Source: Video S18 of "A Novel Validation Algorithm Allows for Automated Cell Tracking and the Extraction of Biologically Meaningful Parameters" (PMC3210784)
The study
The authors develop software that finds cells in time-lapse images, follows each one from frame to frame, and checks the resulting cell paths for errors. Most of the work uses adult stem cells from rat pancreas; a second cell type was filmed as an additional test.

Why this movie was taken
It belongs to that additional test (data set D). It shows human dermal fibroblasts at passage 7, grown from explants of isolated dermis, in DMEM with 10% serum at 37 °C and 5% CO2. This is position 4 of 4 in the experiment. The cells are untreated and unlabelled: there is no fluorescent marker, and grey values come from transmitted light (phase contrast or oblique illumination; which one is not stated for this movie). Single panel. The culture was followed for more than 10 days; frame interval and scale for this file are not stated, no clock or scale bar is visible in the frames supplied, and many of its frames are repeats.

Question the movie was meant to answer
How do the number, shape and covered area of these cells change over time, and can individual cells be followed?

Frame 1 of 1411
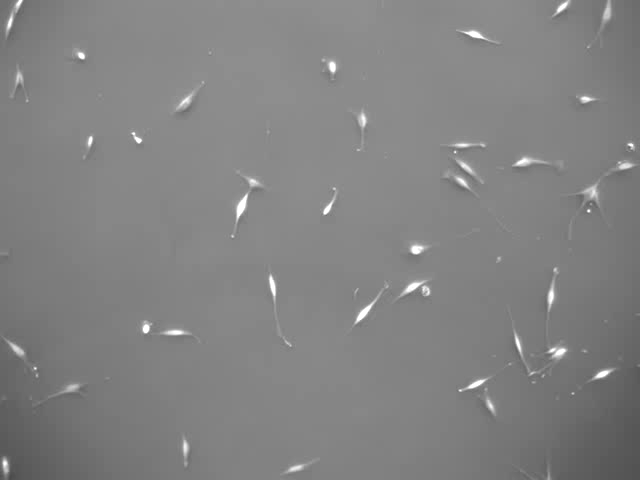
Human dermal fibroblasts are the dermis's matrix-making cells. On a dish they grip adsorbed serum and matrix proteins through integrin adhesions, push out an actin-driven front and pull in the rear by actomyosin contraction. Serum growth factors are known to drive both this crawling and the division cycle, in which a cell rounds up, splits and respreads; as density rises, fibroblasts typically slow their division and align side by side. This untreated passage-7 culture tests how far that programme takes a sparse population over days, and whether individual cells stay traceable.

The population now is far from confluent: roughly forty cells share the field, most substrate bare, so growth should be limited little by crowding. Most cells are attached and polarised, with a thick, bright body around the probable nuclear region and one or two thin processes, some tipped by a small widened end that could be a leading edge or a retracting tail. A few are branched with three or more arms, and a few touch or overlap neighbours, the likeliest places for tracking to confuse identities. Few are broadly flattened, perhaps because spreading is incomplete after plating. The several compact, bright cells could be poorly spread, mitotic or dying; one frame cannot separate these, nor show direction of travel.

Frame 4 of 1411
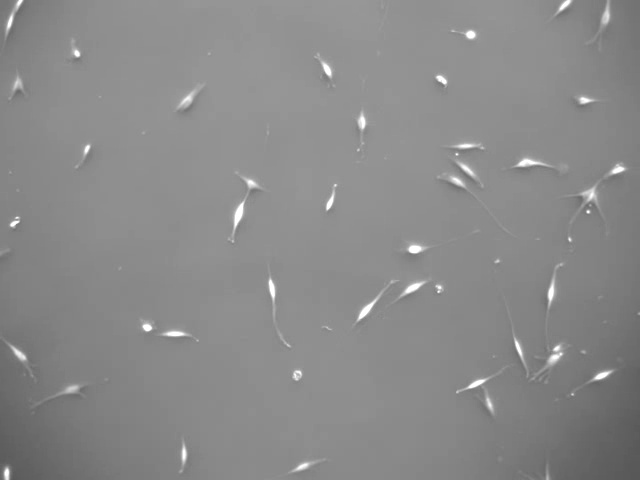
The fibroblasts are mostly remodelling where they sit: nearly all the anchored spindles keep their positions and long axes, while their tips branch, thin or shift by a fraction of a cell length. Adhesions therefore probably turn over at the ends faster than the bodies advance.

Two cells change state in opposite directions. A compact cell near the top has elongated into a spindle with processes at both ends, so it was alive and re-establishing adhesion, perhaps after rounding or incomplete attachment. A spindle farther toward the upper right has contracted into a bright ball that keeps one thin process. Mitotic rounding would do this through cortical actomyosin tension and partial loss of adhesion, but detachment or death could too; two daughters would settle it.

The compact bodies are clearly a mixed group. One has vanished from its place, others appear on bare substrate, and granular ones shift or disappear, suggesting loosely attached or floating cells and remnants. These would break tracks and inflate counts.

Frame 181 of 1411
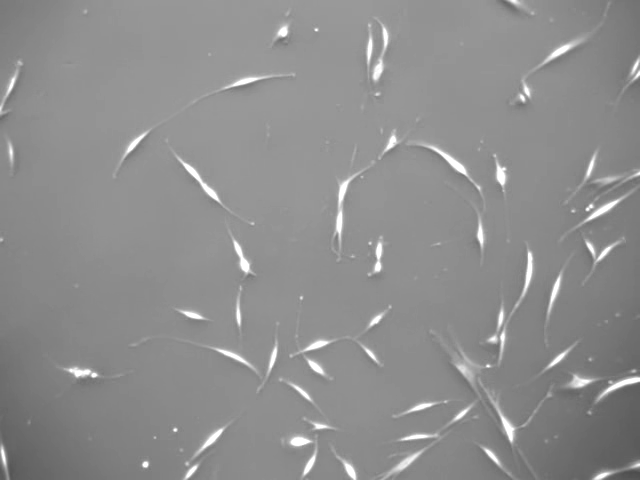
The fibroblasts are now multiplying and migrating together, so the population has grown from about forty cells in view to about sixty. Division is the main source: at least nine cells round, split and respread, though some may have crawled in. The ball that had kept one process becomes two bodies that move apart, so it was mitotic. Near the right edge, a spindle rounds, forms a doublet and respreads as two cells. In the left-central area, the compact cell beside a spindle first spread and crawled free, and only later rounded and divided. Each ball phase is short, as expected for cortical rounding and cytokinesis.

In the upper left, a spindle rounds while its thin tail stays anchored, then divides; its daughters crawl apart with a lengthening strand still spanning them, probably trailing adhesions under actomyosin tension, or perhaps a persisting intercellular bridge.

Cell bodies do travel over this longer interval. Many cells have become longer and meet tip to tip or side by side. A broad, streaked cell at lower right has spread unusually far. The beaded, granular cell at lower left may be dying or carrying debris. Most substrate remains open, but frequent contacts now make identities harder to keep.

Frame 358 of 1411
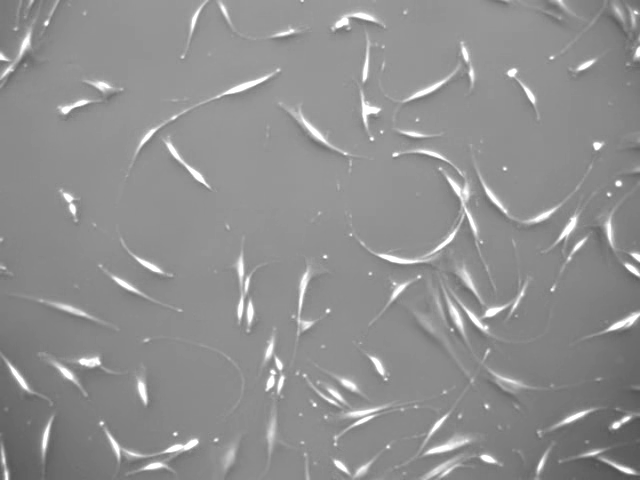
The fibroblasts keep dividing while crawling, raising the count to nearly ninety, with some possibly entering from outside. Several cells round and split here. Near the right edge, a spindle tethered to a neighbour by a strand retracts into a ball, breaks the tether and becomes a doublet, then two short, side-by-side spindles that lengthen.

Rear release now appears to lag behind body advance. In the lower-left area, one cell's body leaves while its long, curved tail persists with its far tip almost fixed, probably held by mature integrin adhesions; whether the tail still joins a body is unclear. In the upper left, the strand between the two sister cells thins and breaks early. The left cell later crawls downward, trailing a thin tail, and another takes its place, so similar arrangements can conceal swapped identities.

Spindles repeatedly gather and cross around the broad, flat cell, which itself creeps only about one cell length toward the upper left over the whole interval, consistent with extensive adhesion. The granular cell at lower left stays nearly in place without disintegrating, weakening the case for rapid death. Spaces are filling unevenly: much substrate remains bare, and local alignment has not become common orientation.

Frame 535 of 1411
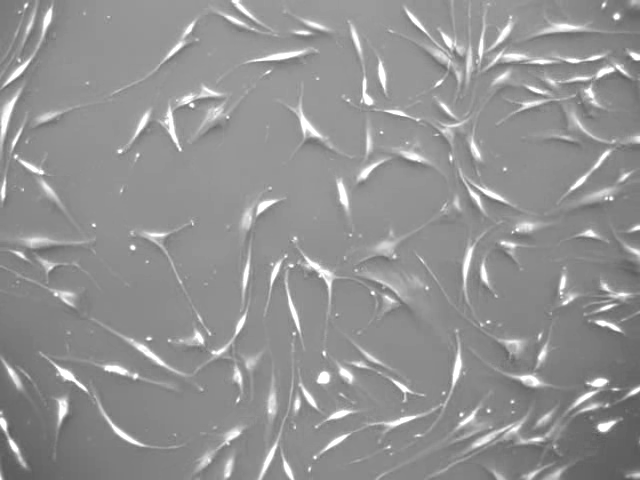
The fibroblasts are still proliferating, and the population is now at roughly 130, though migration into view also contributes. At the far left, a short doublet separated early into two elongated cells, consistent with daughters respreading and moving apart. In the lower centre, a spindle rounded late in the interval and promptly became two bodies in line. The large rounded cell nearby has only just contracted from a spindle and may be preparing to divide, but its fate is not yet visible.

One spindle gives a clear picture of polarised crawling. It left the broad, flat cell toward the lower right, drew out a long tail behind its advancing body, and now ends in a widened front, probably a lamella pulling against slowly releasing rear adhesions. The flat cell crept only about half a cell length. The curved tail at lower left faded by mid-interval, so its anchorage did eventually fail.

Cells held a ring around bare substrate for over half the interval before it opened, perhaps guided by contacts or deposited matrix. Crowding is greatest at upper right, where spindles align locally but bundles still cross, and identities are hardest to follow.

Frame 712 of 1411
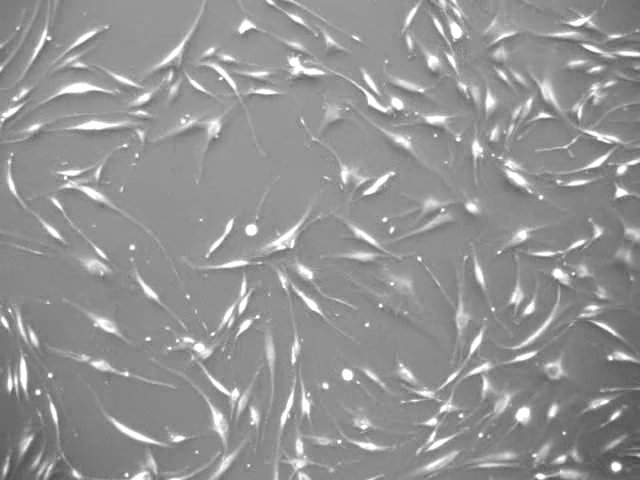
The fibroblasts are still accumulating, to roughly 180 cells, through division and some immigration. The large rounded cell in the lower centre divided almost at once: it elongated, formed a doublet and separated into two bodies that respread as spindles end to end and drew apart. Further left, another cell rounded later and split into two bodies that moved apart. Several new rounded cells could be mitotic or detaching.

Anchored tails now record changes of course. The spindle that left the flat cell has turned, bending its body along the edge of a bare pocket, while its original tail tip stayed fixed throughout; that tail is now thin and beaded, so it may be breaking off. A shorter spindle inside the pocket advanced toward this curved cell, then backed away, consistent with contact inhibition of locomotion, though spontaneous repolarisation would look similar. Left of centre, a cell with a broad forked front sat still, then crawled toward the upper left, stretching its tail.

Just below the pocket, another spindle lost its long process and flattened into a stationary polygon, probably by strengthening adhesions around its margin. Open substrate is shrinking into pockets without a common alignment.

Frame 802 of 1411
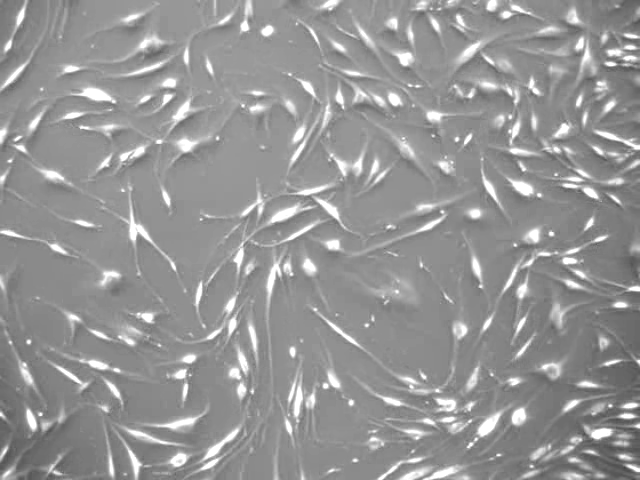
The fibroblasts are still adding cells, to about 220 in view, and are now building a multicellular stream through the centre. Spindles line up along its curve, then fan into an arch that narrows the bare pocket above. Contact guidance along neighbours' bodies or deposited matrix would explain this, though neither is directly visible.

Within it, a broad, pale-fronted cell crawls steadily upward, becomes a compact spindle and draws out a long, straight tail, the front outrunning rear release. A smooth, round cell in the pocket roughened early and soon became one apparent spindle; it was therefore viable, and since it had stayed round without splitting, reattachment fits better than division.

Left of centre, two spindles meet and stay joined in a V, so contact does not always cause retreat, and a tracker could merge them. The broad, flat cell and the polygon barely move. Local order is strengthening at lower right, while elsewhere directions still conflict.

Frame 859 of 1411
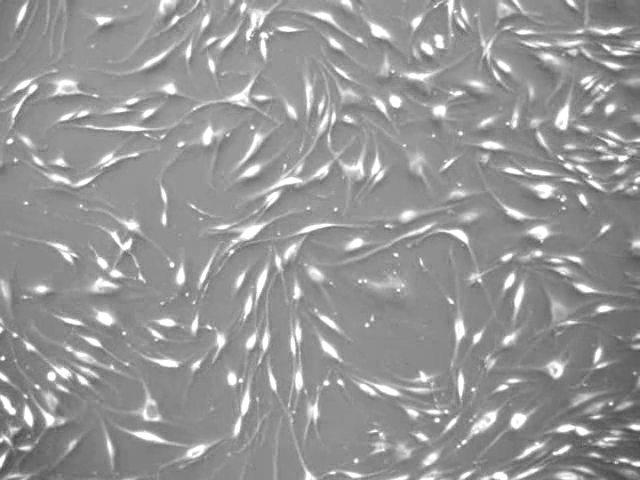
The fibroblasts are extending their central stream into a fan of near-parallel spindles beneath the arch, probably through neighbour or matrix guidance, while the population reaches about 240. The upward-crawling cell has apparently reached the arch's underside and broadened there, its long tail still trailing, though crowding makes its identity uncertain.

Just left of the arch, an isolated spindle divides in full view. It retracts into a smooth ball near mid-interval, elongates, and splits into two short bodies in line that move slightly apart. No neighbour touches it during the split, so cytokinesis explains the second body.

The V-shaped pair was only a temporary arrangement: one body withdrew into the junction, leaving a thin process with its tip almost fixed, before the cluster opened. At lower left, a horizontal spindle collapsed, flattened and repolarised upward as a three-pointed cell.

The broad, flat cell keeps bare substrate around it. A diagonal spindle left this pocket's edge, while another turned downward along its upper right margin, so crowding outside has not yet forced filling.

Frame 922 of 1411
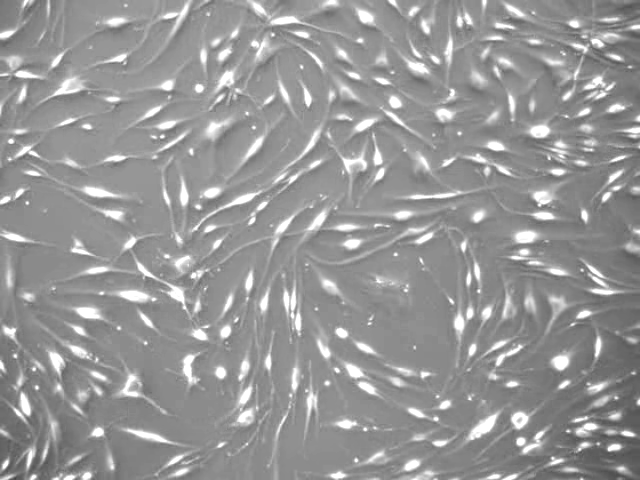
The fibroblasts are now closing the open strip left of the central fan from both sides. Left-hand spindles crawl toward the fan and form an end-to-end chain; its leading cell advances steadily, then almost stops where processes meet, probably because contact suppresses protrusion. From the fan, a spindle crawls the opposite way and ends broad and ruffled at the junction, still drawing a long tail.

Just above, the two daughters of the isolated division first draw back together, then a third spindle crawls upward beside them, trailing a straight tail. Afterwards two spindles lie side by side, and a small compact body sits where their tails converge, probably the lower daughter. On the arch's right shoulder, a crescent-shaped cell rounds into a ball, becomes a doublet and separates into two linked bodies that line the margin, a clear division despite the crowd.

A round cell beside the fan stays round throughout, far longer than a dividing cell does, so brief mitosis does not explain it; weak adhesion, or a thick body inside a thin lamella, might. The broad, flat cell's pocket remains largely bare, while the population creeps to about 255.

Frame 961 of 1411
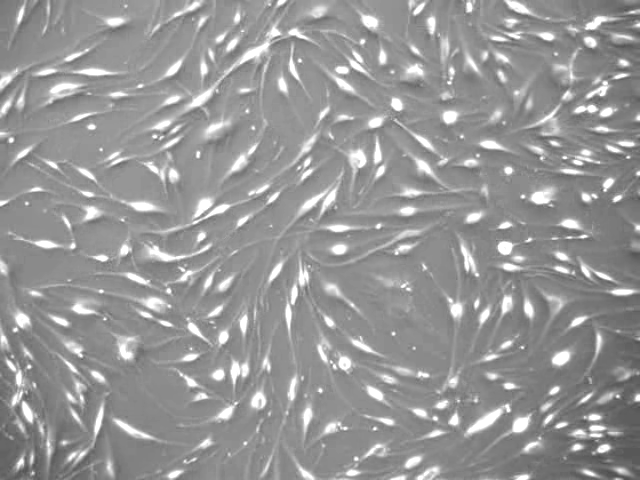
The fibroblasts are breaking and rebuilding the junction left of the central fan, so contact there delayed crawling without ending it. The broad, ruffled cell, almost stationary at first, becomes compact, then repolarises toward the left with a widened front and a long tail. The end-to-end chain beside it passes through a tangle of crossed short bodies and loosens; overlap or division could explain this. A stream spindle also reaches into the strip with a long process.

The three-pointed cell at lower left draws in its arms and crawls slowly upward. Its long, curved tail stays largely in place and thins, again suggesting that rear adhesions release after the actomyosin-driven body advances. Nearby, an irregular body resolves into two cells; it had been a ball just before, so these are probably daughters.

The round cell beside the fan remains round and hardly moves, so it is anchored in some way and a floating cell is unlikely. The four-armed cell under the arch is now rounding, perhaps before mitosis. The broad, flat cell's pocket stays largely open, and the population holds near 255.

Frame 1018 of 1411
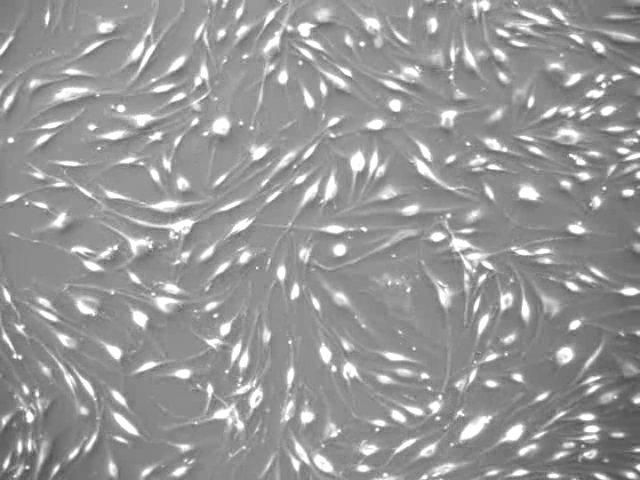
A fibroblast on open substrate at lower left now divides in full view. It is the once three-pointed cell that had crawled upward: it contracts into a smooth ball, becomes an irregular doublet and separates into two bodies that respread and move slowly apart. With no neighbour close enough to explain the second body, this is cortical rounding, cytokinesis and re-adhesion, and the ball phase is brief. The formerly four-armed cell under the arch has been round for longer without splitting, so delayed mitosis or loss of adhesion remains open. The round cell beside the fan persists, further weakening a mitotic reading.

Toward the left edge, a spindle's body advances while its tail tip stays fixed, and it meets a second cell crawling the other way. The two press together and stay in contact, so what looks like a doublet is a collision, not cytokinesis.

The arch's left limb has broken up as its long strand disappeared and cells there shortened, so aligned contacts are reversible. Beaded material by the left junction could be retraction remnants or a dying cell. The flat cell's pocket persists despite crowding along its right rim.

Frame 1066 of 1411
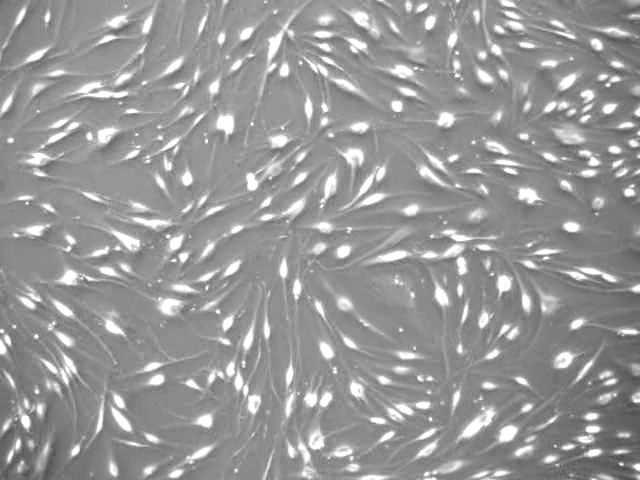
The fibroblasts are redistributing more than filling in, and the count holds near 280. At lower left, both daughters of the division crawl toward the upper left, one ahead of the other, each by one to two body lengths. They leave thin strands across their paths, and the leader ends with a broad, ruffled front. Front protrusion and actomyosin pulling again outpace rear release, and sisters can share a heading after separating, perhaps guided by the same neighbours or matrix. Below them, two other spindles slide together and come to lie side by side.

In the crowded lower centre, a round cell stays single while the spindle next to it contracts into a ball around mid-interval, then settles against it as one compact body. This makes a close pair by approach, with no split visible, so rounding can end without division. Beneath the arch, the apparent formerly four-armed cell broadens again without splitting, which weakens the delayed-mitosis reading.

At the left junction, beads become sparser while neighbouring cells reshape and remain attached, favouring retraction remnants over a dying cell. Above the flat cell, the crossed bundle loosens and spindles line the pocket's upper rim end to end; its interior still stays open.

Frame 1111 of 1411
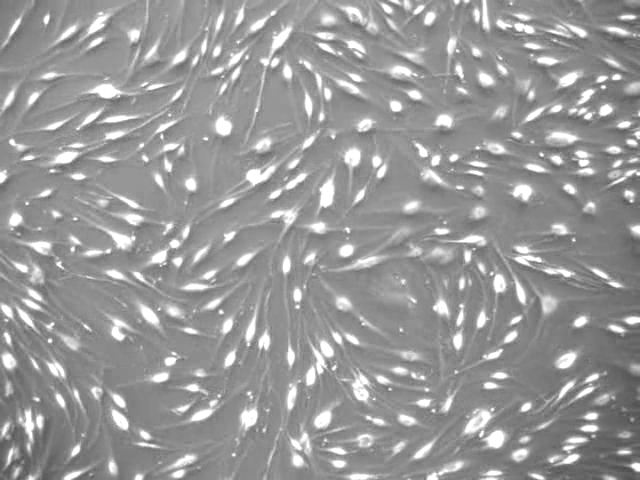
A fibroblast left of the central fan now completes a full division, despite close neighbours. A broad cell draws in its edges slowly, becomes a smooth ball by mid-interval, then quickly splits into two touching bodies that separate and lengthen into spindles. Cortical tension and loosened adhesions would produce the rounding, and a contractile ring the split; small beads left around it are probably retraction remnants. Dense surroundings therefore have not stopped the cycle, and the population is near 290.

At the left edge, a bare pocket closes by migration. A broad-fronted cell, the leading sister from the lower-left division, swings upward and then leftward, leaving its long tail fixed behind it and breaking into a thin strand. The cell that moves up and broadens just below it is the other sister, which has kept crawling the same way. One division has thus supplied both cells that close this gap.

The broad, flat cell's pocket remains mostly open, although the spindles lining its upper rim loosen. The round cell beside the fan is unchanged, again unlike brief mitosis.

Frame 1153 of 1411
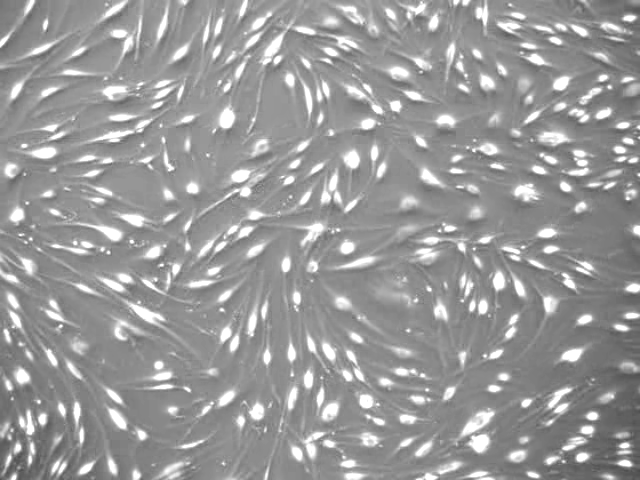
The fibroblasts left of the central fan are sorting into a more coherent diagonal stream. Over this interval long processes reach in from the left edge, and spindles that had lain at mixed angles now run roughly parallel, down toward the fan's lower side. Contact guidance along neighbours' bodies, or along matrix they deposit, probably drives this more than net travel, since several bodies barely move. One hook-shaped cell stays bent in place, apparently outside the stream.

Division continues. At the left, the upper of two parallel spindles contracts into a ball, becomes a doublet and separates; one daughter moves off toward the upper left, and the other elongates beside the undisturbed lower spindle. Just below the arch, a bright, compact spindle becomes a tangle of short bodies early, then resolves into parallel spindles, though overlap with a neighbour cannot be excluded there.

The round cell beside the fan and the broad, flat cell's open pocket both persist, so a population of about 300 still has not forced even coverage.

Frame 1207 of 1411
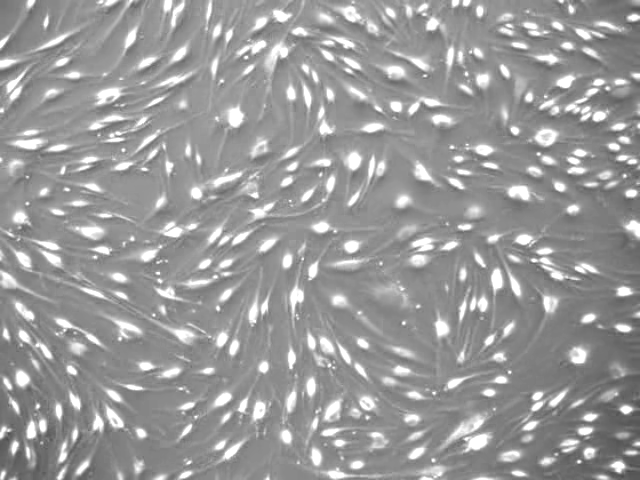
The fibroblasts are strengthening the diagonal stream left of the central fan by recruiting a cell and by travelling along it. The hook-shaped cell, which I had placed outside the stream, unbends by mid-interval, spreads broadly in place and then narrows into a spindle nearly parallel to its neighbours. This probably reflects new adhesions formed across a wide lamella, followed by actomyosin tension along one axis, with guidance from neighbours or matrix setting that axis. A large spindle just above it creeps steadily down the stream by about a body length, so alignment now carries some net movement.

Above the stream, a small, compact cell keeps its shape for half the interval, then flattens into a three-pointed form and comes to lie against a neighbouring spindle, so that the two look like one branched cell. No sister appears, and contact here does not make it retreat. Toward the right edge, a relatively isolated broad spindle contracts into a rough-edged round body; it has not yet split.

The flat cell's pocket remains mostly open, and the population stays near 300.

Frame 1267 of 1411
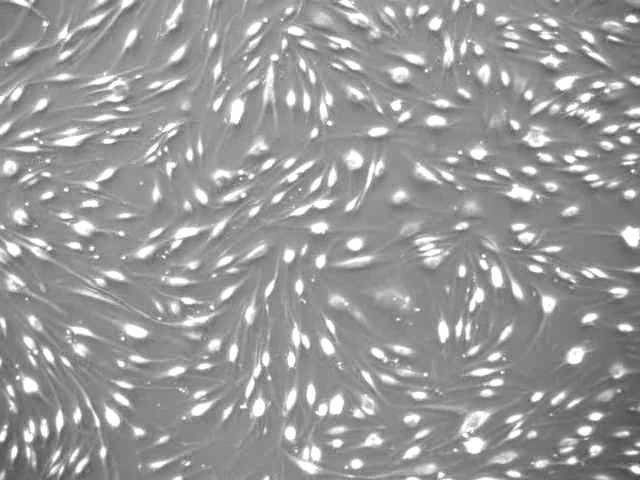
The fibroblasts are now resolving a collision between two aligned groups. At the lower end of the diagonal stream, a large spindle facing the fan broadens early and loses its forward point. It then sweeps a new front to the right and finally upward along the fan's margin, while its long process stays behind as a curved tail. Contact with cells lying across its path probably suppressed protrusion there, with guidance along their flanks setting the new course. Above this, a tangled area gradually becomes a row of near-parallel spindles, so order is spreading as several differently oriented domains, not one common axis.

Between the groups, a star shape proves to be two overlapping cells. The small cell lying on a spindle extends a process across it, slides over or under it and settles on the far side, next to a small, dim cell already there. Crossing a neighbour, not division, makes this side-by-side pair. The rounded cell toward the right edge has still not split, making brief mitosis less likely. The flat cell's pocket stays largely open, with the population near 310.

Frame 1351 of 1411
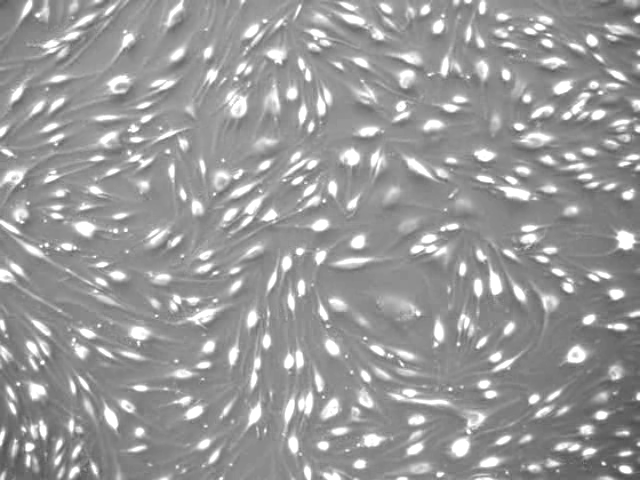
The fibroblasts are consolidating local domains rather than merging them. Left of the central fan, several spindles form an upright column, becoming more parallel, with some slipping downward by up to about a body length. Roughly horizontal neighbours stop at its flank, so two alignments meet nearly at right angles. Contact guidance within each group, and blocked protrusion where they meet, would probably sustain this boundary. A spindle beside the column shortens after mid-interval into a small, dim, three-pointed cell, perhaps losing its single polarity as it spreads.

Division still occurs. Just above the spindle that had turned along the fan, the small cell that crossed its neighbour contracts into a ball, becomes a doublet and separates into two short bodies that lie side by side. On the arch's left limb, a bright spindle first lengthens, then contracts into a rounded cell with a dim centre, still unsplit; early mitosis or weakened adhesion could explain it. The older round cell toward the right edge also remains undivided, further favouring a non-mitotic state.

Late on, stacked cells on the flat cell's upper right rim separate into an oblique row, tightening the pocket's border without filling it. The count stays near 310, so rearrangement now outweighs net growth.

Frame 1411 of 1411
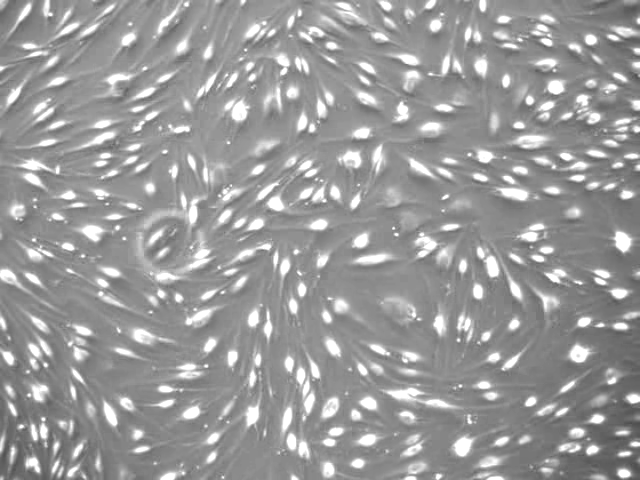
The fibroblasts end the movie still able to divide. At the left edge, a broad cell quickly contracts into a ball, becomes an irregular doublet, then gives way to two closely stacked bodies that respread into spindles. Cortical rounding, cytokinesis and re-adhesion fit this sequence best, although neighbours crowd it. Yet the count stays near 315, so such divisions now add little net growth in view.

Not every rounded cell follows that path. The one on the arch's left limb stays compact and undivided, as does the older one toward the right edge, so brief mitosis does not explain them. The round cell at the fan's upper right also keeps its place and brightness. Left of the arch, by contrast, a ring-shaped cell dims and blurs as beads gather nearby, perhaps lifting out of focus or breaking down. At lower right, a broad cell end withdraws, leaving a small granular remnant.

The upright column and the flat cell's open pocket persist, so growth and crawling have produced locally aligned domains, not uniform cover. The ring around two left-hand spindles is probably an out-of-focus floating object.

